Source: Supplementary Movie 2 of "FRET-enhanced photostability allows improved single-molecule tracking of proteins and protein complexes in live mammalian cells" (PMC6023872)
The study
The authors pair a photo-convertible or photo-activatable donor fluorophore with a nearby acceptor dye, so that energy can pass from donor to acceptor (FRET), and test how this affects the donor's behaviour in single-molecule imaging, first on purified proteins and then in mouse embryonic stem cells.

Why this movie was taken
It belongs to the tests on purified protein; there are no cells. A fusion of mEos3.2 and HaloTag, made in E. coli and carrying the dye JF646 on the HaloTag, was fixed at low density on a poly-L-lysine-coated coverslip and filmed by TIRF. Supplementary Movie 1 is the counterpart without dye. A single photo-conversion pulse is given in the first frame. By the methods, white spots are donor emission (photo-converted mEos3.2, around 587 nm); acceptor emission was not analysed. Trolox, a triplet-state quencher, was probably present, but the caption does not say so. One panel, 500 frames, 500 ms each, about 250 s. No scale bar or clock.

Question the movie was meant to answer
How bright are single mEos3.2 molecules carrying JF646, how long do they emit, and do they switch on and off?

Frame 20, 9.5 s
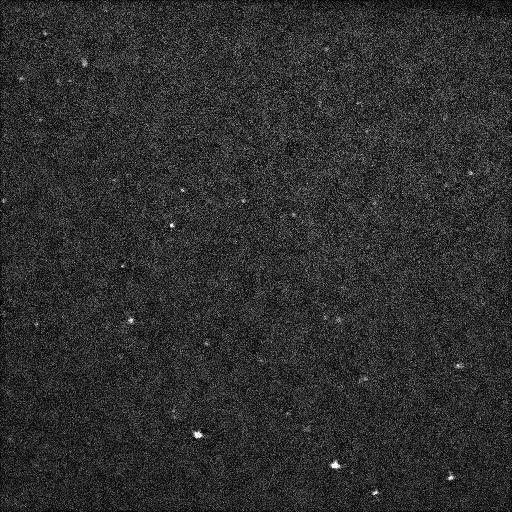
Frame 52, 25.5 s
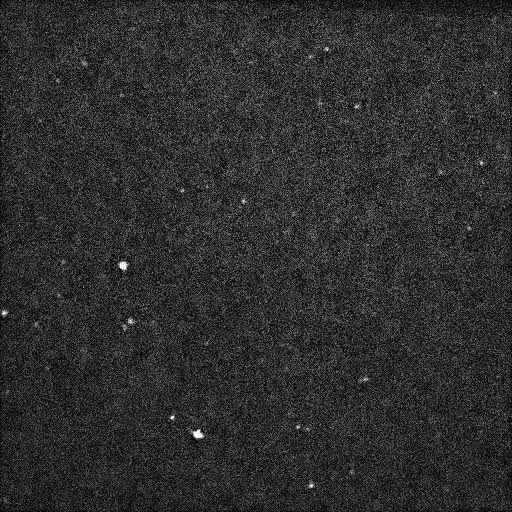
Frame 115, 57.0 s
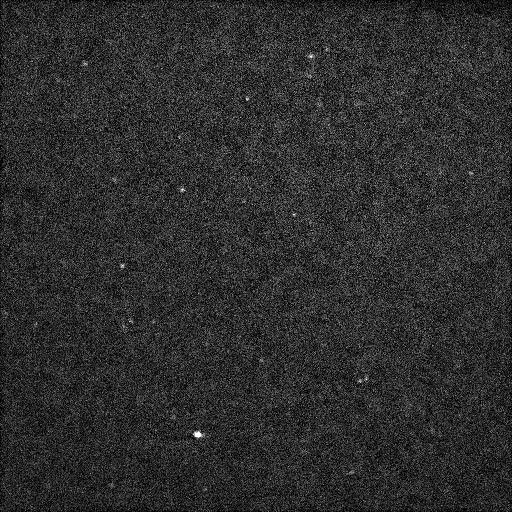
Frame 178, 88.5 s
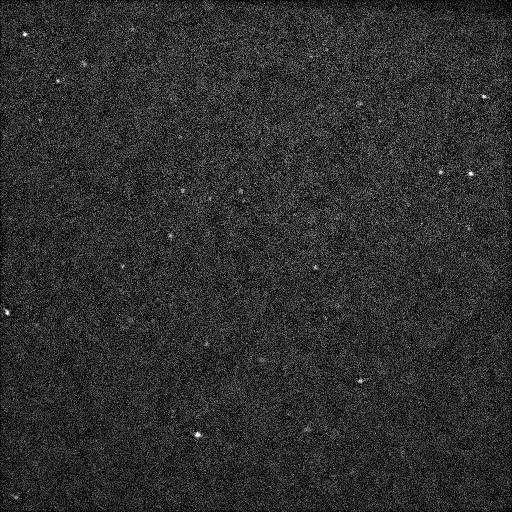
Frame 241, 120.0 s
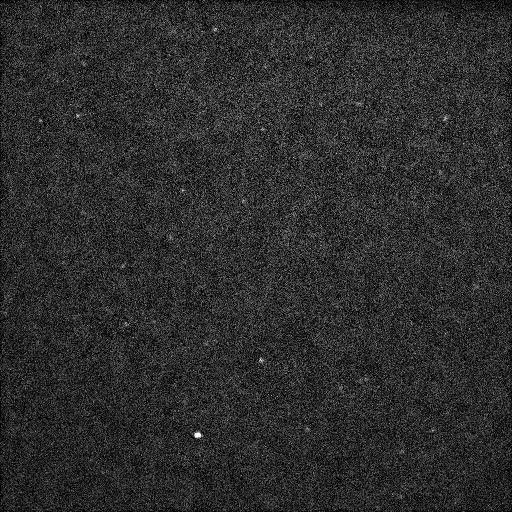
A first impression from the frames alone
A subset of original sites emits dimly for four minutes with brief bright surges, unlike the dye-free counterpart. Seen: the same fixed sites reappear panel after panel to 249.5 s, mostly dim and surging one at a time for about an exposure. My notes put this at about forty of roughly a hundred initial sites, against almost none after 15 s in the dye-free movie. Established: energy transfer shortens the donor's excited state, leaving less time for bleaching. Inference: the dim level is a JF646-quenched but protected mEos3.2, and the surges are short losses of quenching as JF646 blinks. If so, donor brightness alone reports acceptor on/off kinetics. Rapid donor blinking, several proteins per site, or an unmatched buffer or laser between the two movies could also explain it.

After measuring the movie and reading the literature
Dim, long-lasting spots with brief bright surges
With the dye attached, about half of the starting spots (66-67 of 120) keep glowing dimly for four minutes and some flare briefly; the paper already shows this and explains the flares as brief lapses of the dye's quenching, an explanation the donor light alone can neither prove nor exclude.

First, what is missing: nobody recorded the acceptor during these surges, so donor light is the only evidence for what causes them.

A donor fluorophore beside an energy acceptor should be dimmer and longer-lived, and should brighten whenever the acceptor goes dark. The first reader saw this pattern in the dye-carrying mEos3.2 movie and drew that conclusion.

The pattern is real. After matching display gain, 66-67 of 120 initial spots stay measurably lit late in the movie, against 0-2 of 76 in the dye-free movie and one of 300 empty positions. Surges over 1500 units occur at 46 of 63 persistent spots, mostly for one frame, within about 30 nm of the dim spot and far above the empty-position rate. Drift, splicing and defocus do not explain it.

It is already published. Supplementary Fig. 3 shows such traces and its legend offers the same explanation, a transient JF646 triplet dark state. Figs 1d and 2d show the dim, long-lived molecules. The finding is not new.

That the dim state depends on the dye is well supported, though by one field of each kind. What the surges are is less clear. A donor that loses its acceptor loses its protection and should bleach as dye-free molecules do. Among 48 dim sites chosen on frames 20-80, 27 surged afterwards, for 54.5 s in all. About 11 should have been lost (95% range 7-16); 3 were. That hints that some spots hold more than one emitter. Forty of 97 late-detected spots were dim from the first frame, and brief flares also occur without dye, though about six times less often.

Several results go the other way. The shortfall disappears if donors bleach 2.5-3 times more slowly in surges than in the dye-free movie. Two of the three losses look as a single pair should: one site went dark right at a surge, another from a long bright period. Of 43 sites that stayed lit, 22 are flat, 9 fade and 12 drop by a partial step, so gradual fading is not general. Surges become rarer with time across all 48 sites (second/first half 0.41, CI 0.21-0.75), but among retained sites the interval reaches no change. Surge height against dim level separates nothing.

So the observation is confirmed and ordinary for this paper. The dim state is probably quenched mEos3.2. Whether each surge is an acceptor blink remains untested, and reading acceptor kinetics from donor brightness needs acceptor emission or donor lifetime recorded alongside.

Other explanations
A. Several emitters per spot (several fusion proteins, or a JF646-dependent dim emitter plus blinking or newly converted mEos3.2). About 35%. For: 3 losses against 11.1 expected; 40 of 97 late sites dim from frame 1 with no bright start; persistent sites start bright (mean 2995) and settle to about 880 by frame 16; surges also occur without dye (0.20 per 100 s). Against: the loss test depends on a bleaching rate that need only be 2.5-3 times too high; most retained sites are flat, not fading; two FRET-like losses.
B. Dim light from a blue-shifted JF646 product or impurity. About 10%, part of A. For: silicon rhodamine is listed among dyes that blue-convert. Against: JF646 itself was not found in that paper; no spectrum here to test it. Plain JF646 leakage through the 587/35 filter should be far too weak (established knowledge, not measured).
C. Ordinary mEos3.2 blinking or display gain. Under 5% for the dim state, since rescaling leaves 0-2 of 76 in M1. It can account for some surges: M1 sites surge at about a sixth of the M2 persistent-site rate.
D. Shot noise, drift, focus, splicing. Under 3%: 0.008 surges per 100 s at empty positions; spot shape constant, ring/core 0.237-0.246.
E. Buffer or laser mismatch between the two movies. About 10%: identical conditions are stated and Supplementary Table 1 gives PBS with 2 mM Trolox, but one field of each cannot prove it.
Undecided test: surge increment against dim level has slope -0.70 (CI -1.59 to 0.10, 30 sites), compatible with one quenched donor (-1) and with addition (0).

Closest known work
Nearest: PMC6023872 (the source, opened). Same observation, same interpretation. Left over here: a surge-rate and loss-after-surge count on one movie, which is a check on the explanation, not a new phenomenon.
PMC11239528 (opened, passages): acceptor triplet occupancy lowers FRET; same principle, other dye pairs.
PMC3496711 (opened, passages): simulated long-lived dark acceptors give bimodal FRET efficiencies; same principle, no such traces.
PMC7536177 (opened, passages): single mEos3.2 blinks, with 50-60% detected exactly once; no FRET acceptor.
PMC8246296 (opened, passages): far-red dyes including silicon rhodamine blue-convert; JF646 not found in it.
PMC11543600 (opened, passages): photoblueing of other far-red dyes.
PMC10643137 (opened, passages): later work by the same group citing the source; nothing on surges in those passages.
PMC4027219 (search hit, not opened): photostability of internally labelled Cy3/Cy5 DNA.

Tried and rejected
Display gain as cause of the M1/M2 difference: rejected after rescaling. Surge height against dim level: inconclusive. Loss count with sites chosen on whole-movie brightness (1 lost against 17.1 expected): favours survivors and left out three sites that went dark, so replaced by selection on frames 20-80. Five-fold surge decline: withdrawn as a general statement, because among 43 retained sites the second/first half ratio is 0.57 with CI 0.32-1.00. Gradual fading of most sites, suggested by a check (median late/early 0.81; 3 of 67 to near zero; step detector recovered 43 of 44 synthetic losses): withdrawn, because 22 of 43 retained sites are best fitted as flat and only 9 as linear fade. Post/pre-surge dim ratio around single events, 9 of 97 below 0.3: not used, since multi-burst sites and noise were not separated. CENP-A movies as a repeat: not comparable.

